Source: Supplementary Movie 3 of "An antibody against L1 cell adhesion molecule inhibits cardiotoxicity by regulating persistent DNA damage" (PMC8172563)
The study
The authors examine how radiation and doxorubicin damage the heart, focusing on vascular endothelial cells and the adhesion molecule L1CAM. Here they test whether irradiated endothelial cells affect heart muscle cells growing with them.

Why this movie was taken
It is one of three co-culture conditions; the others use non-irradiated endothelial cells, or irradiated ones given control siRNA. Here human umbilical vein endothelial cells (HUVECs) were transfected with L1CAM siRNA, irradiated with 10 Gy and, 48 h later, co-cultured with cardiomyocytes derived from induced pluripotent stem cells. It was filmed after 5 days of co-culture. Single panel: grey is transmitted light; red is presumably PKH26, the tracking dye used to label the endothelial cells (the movie has no colour key). The cardiomyocytes carry no stated marker. The methods say beating was measured for 1 min, but the movie's frame interval and real duration are not given. No clock or scale bar is visible.

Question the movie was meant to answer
Do the cells in this co-culture move or beat, and if so where, how often and how regularly?

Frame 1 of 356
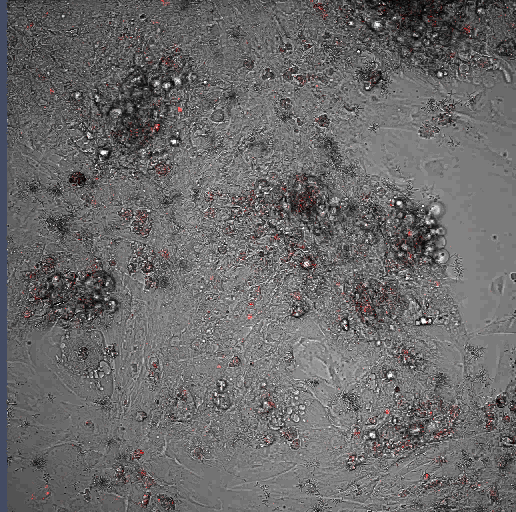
This co-culture pairs human iPSC-derived cardiomyocytes with HUVECs that received L1CAM siRNA and then 10 Gy, and five days together have left a crowded, uneven tissue. Cardiomyocytes of this kind normally beat without a nerve: membrane pacemaker currents trigger action potentials, calcium entry releases more calcium from the sarcoplasmic reticulum, and the myofilaments shorten. Gap junctions pass the excitation on, so a connected sheet can contract as one. Irradiated endothelium could disturb this through secreted factors, direct contact or lost support; the movie asks whether beating is present, and how regular it is, when L1CAM has been knocked down.

The cells have gathered into several dense, multilayered mounds joined by a granular sheet, with thinly spread, elongated cells toward the lower part and a sparsely covered gap on one side. The mounds and sheet probably contain the cardiomyocytes, but these carry no marker. The presumed PKH26 signal is punctate and concentrated in and around the mounds, as expected when a membrane dye is internalised over days; debris uptake could also pass it to other cells, so it locates endothelial material imperfectly. Round, refractile cells on the mounds may be dying or loosely attached. A single frame cannot show contraction, but the continuous sheet offers a possible path for coordinated beating.

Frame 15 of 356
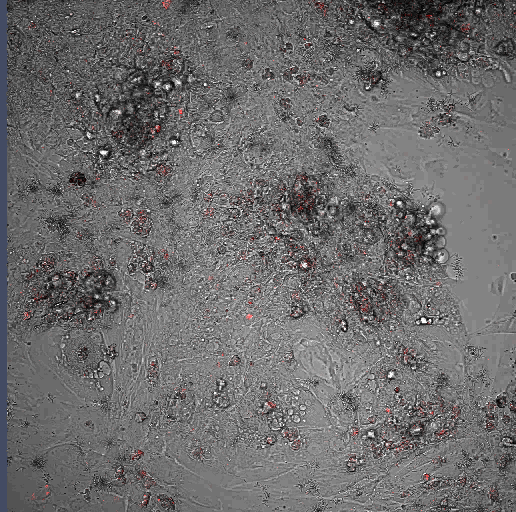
The cardiomyocyte tissue is beating. The movie opens with the central and lower tissue already shortened: the refractile cell in the central sheet and the oval cell beside the lower mound start displaced, recoil together to rest by frame 6, and the oval cell is pulled back the same way at frame 11. Shortening followed by elastic recoil in a few frames fits calcium-driven contraction, whereas migration would carry cells onward. The pull reaches the edge: a refractile cell on the mound bordering the bare gap moves with each beat. The bare gap and the thin, elongated cells at the bottom hold position, so the dish has not drifted.

At frame 15 the round cell beside the upper mound is drawn toward that mound while the lower tissue has already relaxed. This need not mean that the regions beat in turn; a line-by-line scan would show later beat phases lower in the same image. The moving refractile cells are probably passengers on contracting cardiomyocytes, and attached endothelial cells may be dragged too, so moving PKH26-bearing material does not show endothelial contraction. Two beats about ten frames apart cannot yet establish regularity.

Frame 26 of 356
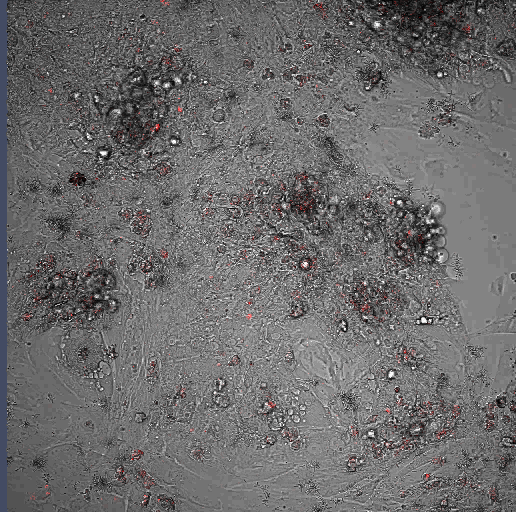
The cardiomyocyte tissue relaxes, completes one more beat and ends the interval at rest. After recoil at frames 16–20, the oval cell beside the lower mound is drawn toward that mound at frame 21 and is back by frame 23, while the round cell beside the upper mound is drawn toward its own mound at frame 23. By frame 26 all of them lie at their resting positions. Quick pull and full return fit calcium-driven shortening, followed by calcium removal and recoil of the stretched layer.

The refractile cell in the central sheet is pulled two ways within this one beat, first toward the central mound and then slightly past rest toward the lower mound. It is probably tugged passively between contractile areas whose force peaks at slightly different moments. The gap-edge mound moves with the beat, but the bottom elongated cells do not. This beat follows the last by about ten frames, as expected if one excitation recurs at a steady rate and spreads through the connected tissue, probably by gap junctions; mechanical pulling alone could also link neighbours.

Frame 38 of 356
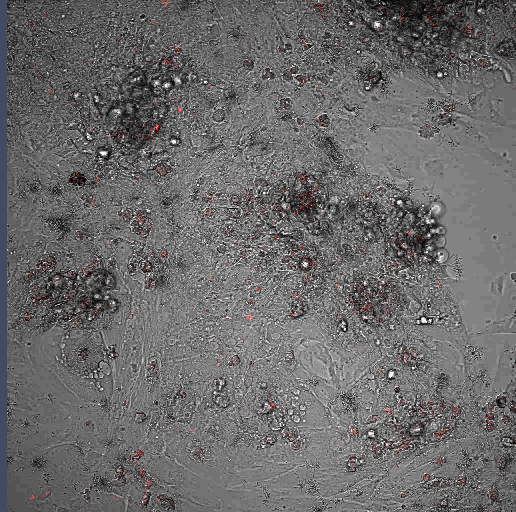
The cardiomyocyte tissue completes another full beat in this interval. It lies at rest until about frame 30, shortens at frames 31–34 and is relaxed again from frame 35 to the end. At frame 33 the refractile cell in the central sheet is pulled toward the lower mound, the round cell beside the upper mound is drawn toward that mound, and refractile cells on the mound bordering the gap shift along its edge. The bare gap and the bottom elongated cells stay still.

The twitch is brief compared with the rest that surrounds it. During that rest calcium is presumably low and the myofilaments slack, while pacemaker currents bring the membrane back toward threshold. This beat comes about ten frames after the previous one, so the rhythm continues without a pause. PKH26 puncta also vary in brightness between images of resting tissue, which is probably detection noise and says nothing about endothelial activity.

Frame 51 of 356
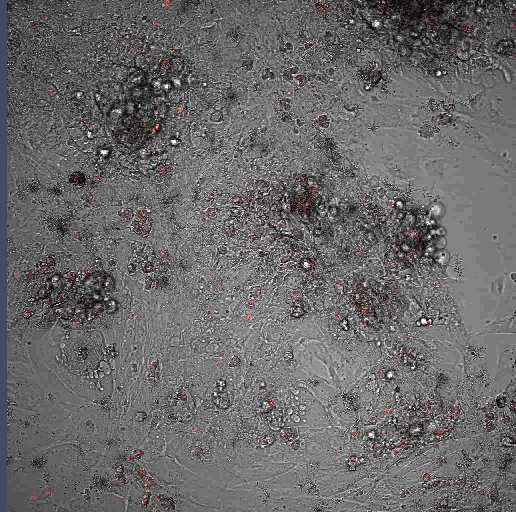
The cardiomyocyte tissue beats fully at frame 43, relaxes from frame 45, and is strongly shortened again at frame 51. Both beats look alike: the oval cell beside the lower mound is drawn toward that mound, while the round cell beside the upper mound shifts the opposite way, toward its own mound. Opposing movements on one sheet show that the tissue pulls toward several contractile centres and is not sliding as a whole. The refractile cell in the central sheet barely moves at frame 51, as expected where opposing pulls nearly cancel.

The elongated cells at the bottom hold still, so the dish has not drifted, whereas the mound at the edge of the gap moves with the rest. The upper and lower mounds are both caught shortened in the same image, which supports one excitation reaching both, probably through gap junctions. The relaxed spell between the beats is the normal resting phase, long enough for calcium to be cleared and for pacemaker currents to reach threshold again.

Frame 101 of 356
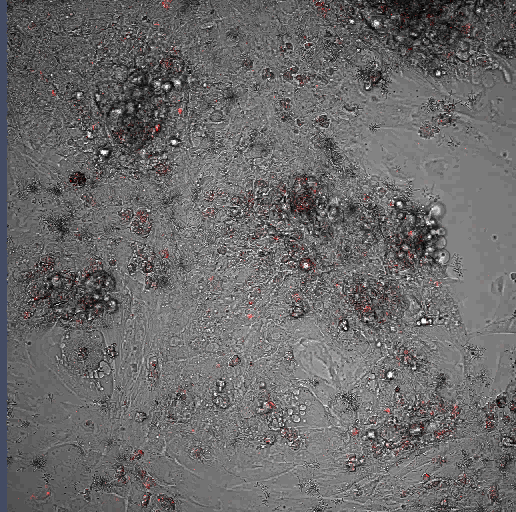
The cardiomyocyte tissue recoils fully by frame 55 and then beats five times, near frames 61, 71, 82, 93 and 101, so frame 101 catches it near peak shortening. At that moment the tissue around the upper mound converges on it, the round cell beside that mound is drawn in, and the oval cell beside the lower mound and refractile cells at the gap edge are displaced too. Relaxation between beats presumably follows calcium reuptake into the sarcoplasmic reticulum and export from the cell, letting stretched attachments pull the sheet back.

Every region moves once per beat, and none skips or adds one, so the mounds behave as one coupled tissue. In several beats the lower tissue appears ahead of the upper, in simple order down the image, which fits line-by-line scanning better than a wave starting at one site.

Cells return to the same resting places after each beat. The mounds have not compacted, the gap-edge cells have not advanced, and PKH26-bearing material keeps its distribution, which argues against migration. The even spacing of about ten frames points to a regular pacemaker. No effect of L1CAM knockdown can be read from one condition.

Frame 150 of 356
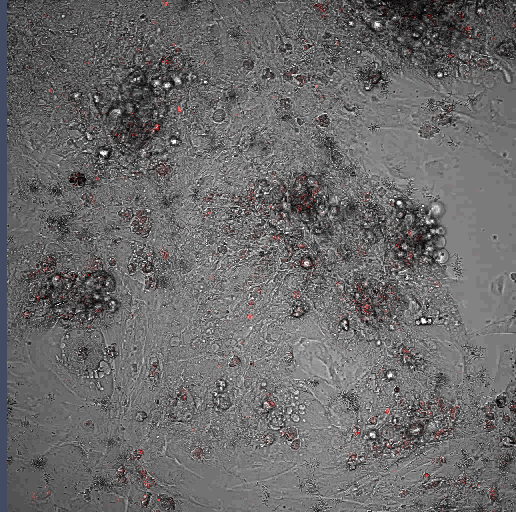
The cardiomyocyte tissue keeps its rhythm, with beats near frames 111, 121, 131 and 141 and a fifth in progress at frame 150. In that last image the oval cell beside the lower mound is drawn toward the mound and the refractile cell in the central sheet is pulled toward the central mound. The round cell beside the upper mound lies at rest, rounder and farther from its mound than at frame 101, because it has recoiled from that earlier shortening. The upper tissue was probably scanned just before the beat and the lower tissue just after it began, so the contrast does not show that the two are out of step.

The tissue spends most of each cycle relaxed, and every twitch brings cells back to the same resting places. The bare gap and bottom elongated cells hold position, so these are local deformations. The mounds neither compact nor break up, and PKH26 keeps its distribution, so the attachments withstand repeated loading. Neither the spacing of beats nor the size of the fullest excursions has changed noticeably since the movie began.

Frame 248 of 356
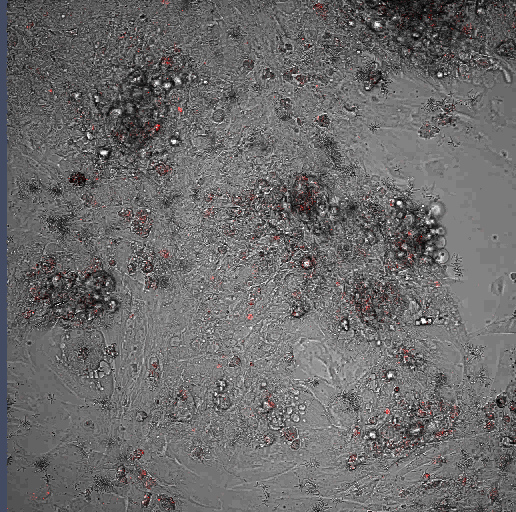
The cardiomyocyte tissue beats steadily throughout this interval. After the previous beat ends, nine complete beats follow, about ten frames apart, and a tenth is under way at frame 248, with no long quiet stretch. At frame 248 the refractile cell in the central sheet is pulled toward the central mound and the oval cell toward the lower mound, as in earlier beats. The same excitation and attachments are evidently engaged each time. The round cell beside the upper mound is at rest in that image, as it was at frame 150, because its part of the field was scanned before shortening reached its visible phase.

Most of each cycle is spent relaxed, and the sheet returns to the same position after every twitch. Tissue between the mounds is stretched as they shorten, so cells there are loaded in every cycle even if they do not contract themselves. The mounds and PKH26-bearing material keep their arrangement, and fully developed beats displace the tissue as far as before. Repeated contraction has therefore caused no visible detachment, compaction or weakening. Any contribution of L1CAM knockdown cannot be judged here.

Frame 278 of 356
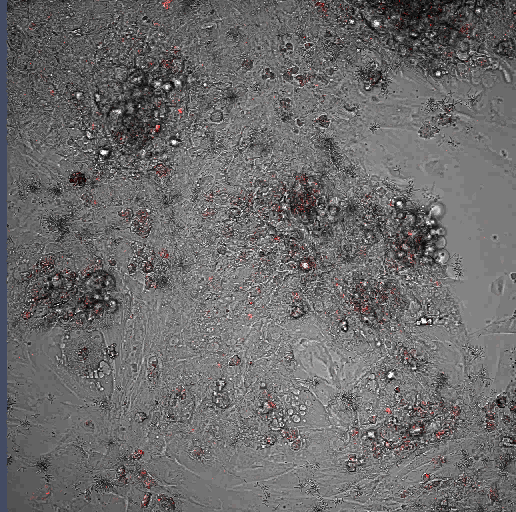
The cardiomyocyte tissue finishes the beat that closed the last interval, is relaxed by frame 251, and then beats near frames 257, 267 and 277. The last is still visible at frame 278: the round cell beside the upper mound is narrower and drawn toward that mound, because the tissue there is shortened, while the oval cell beside the lower mound has almost recoiled. The refractile cell in the central sheet is again pulled first toward the central mound and then past rest toward the lower mound.

Refractile cells on the large mound bordering the gap shift in the same beats, so strain reaches the free edge of the tissue; the bare gap and bottom elongated cells hold position. The rhythm is unchanged at about ten frames per beat. Quick shortening, full recovery and a long relaxed phase suggest that calcium release and removal are still working, although calcium itself is not reported here. Tissue layout and PKH26 distribution are unchanged, so beating causes no visible detachment.

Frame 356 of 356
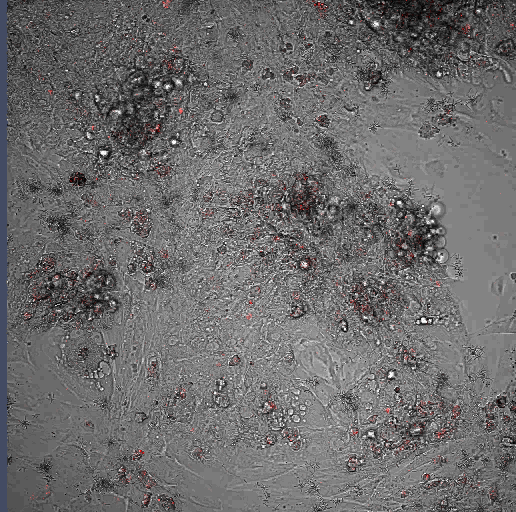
The cardiomyocyte tissue is still beating as the movie ends, at the same pace. Eight beats occur here, near frames 286, 296, 306, 316, 326, 336, 346 and 355–356, and the movie stops during the last. At frame 355 the oval cell beside the lower mound is drawn toward its mound and the refractile cell toward the central mound. At frame 356 these have recoiled, while the round cell beside the upper mound is drawn in. The handover probably reflects line-by-line scanning of one nearly simultaneous contraction.

The fullest excursions are as large as those near the start, and cells return to almost exactly the same resting positions. Cells on the gap-edge mound ride with the beat but do not advance into the gap, and the bottom elongated cells stay still. PKH26-bearing material beside the upper mound is carried with the sheet, so its motion does not show endothelial contraction.

Together, the intervals show a coupled tissue beating regularly, with each region shortening and recovering once per cycle and its attachments preserved. The absolute rate needs the true image interval, and any L1CAM effect needs the companion conditions.

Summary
The co-culture is a spontaneously and regularly beating tissue. About 37 beats, counting those cut off at each end, occur in 356 frames, one every 9.7 frames or so, with no pause or dropped beat. The cardiomyocytes, identified only by behaviour, probably depolarise through pacemaker currents, shorten as calcium rises and relax as it is removed, while attachments recoil. Shortening and recoil fill roughly the first 30% of each cycle, and the rise is quicker than the fall; the tissue rests for the remainder.

Movement is widespread: nearly two-thirds of the textured tissue shifts measurably. It is strongest around the upper mound, where cells converge by up to about a fifth of a rounded cell's width. The central sheet, the lower, side and gap-edge mounds and the tissue in the upper corner beyond the gap also move, whereas the bare gap and the elongated cells at the bottom are nearly still. In the central and lower tissue, frames 1 and 248 are shortened and frames 26 and 356 are at rest; frame 101 is near peak shortening. Amplitude and resting positions do not change through the movie, the mounds neither compact nor detach, and PKH26 keeps its distribution.

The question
Answered for movement, place and rhythm. The cells beat, and every measurable region does so once per cycle. Counted in acquired images (150, each held for one to four frames, which makes the spacing look uneven), the interval is 4.11 images with a spread of about 2%. Because the image is scanned line by line almost without dead time, missed beats or a much faster aliased rhythm are unlikely. The real rate is not certain. If these 150 images are the one-minute recording in the methods, it is about 37 beats per minute, of the same order as the 20–24 reported in another iPSC-cardiomyocyte culture (PMC8533970).

The companion movies have the same number of images. The non-irradiated co-culture beats about 32 times and the irradiated control-siRNA co-culture about 29 times, with intervals of 4.8 and 5.1 images if all were acquired at the same speed. All three beat; the L1CAM-siRNA field is the fastest and its interval the least variable. One field per condition cannot show that L1CAM knockdown caused the difference; replicate cultures are needed.

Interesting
First, the regions contract nearly together. Lower tissue always seems to lead upper tissue, by about one image interval over the full height, but the delay follows image row almost perfectly, is absent from side to side, and appears in both companion movies. It is a scanning effect. Once it is allowed for, onset differs between regions by only about 1–2% of a cycle. This favours well-coupled excitation over separate pacemakers. Confidence is high for near-simultaneity, moderate for gap junctions as the cause; fast calcium or voltage imaging with gap-junction blockade would test it.

Second, mounds pull against the tissue between them. Cells converge on the upper mound while bands between mounds are stretched, and the refractile cell in the central sheet is tugged first one way and then the other in many beats. Contractile areas may develop force with slightly different time courses, or some tissue may be passive. Confidence in the pattern is high, in its cause low; traction-force imaging with troponin T staining would help.

Third, PKH26 is concentrated as puncta in the central, lower and side mounds, is sparser in the upper mound although motion is strongest around it, and is sparse in the bottom elongated cells. Endothelial cells may have joined or died in the labelled mounds, or passed dye to neighbours. Confidence in the pattern is moderate, in its cause low; staining for CD31, troponin T and a fibroblast marker would help.

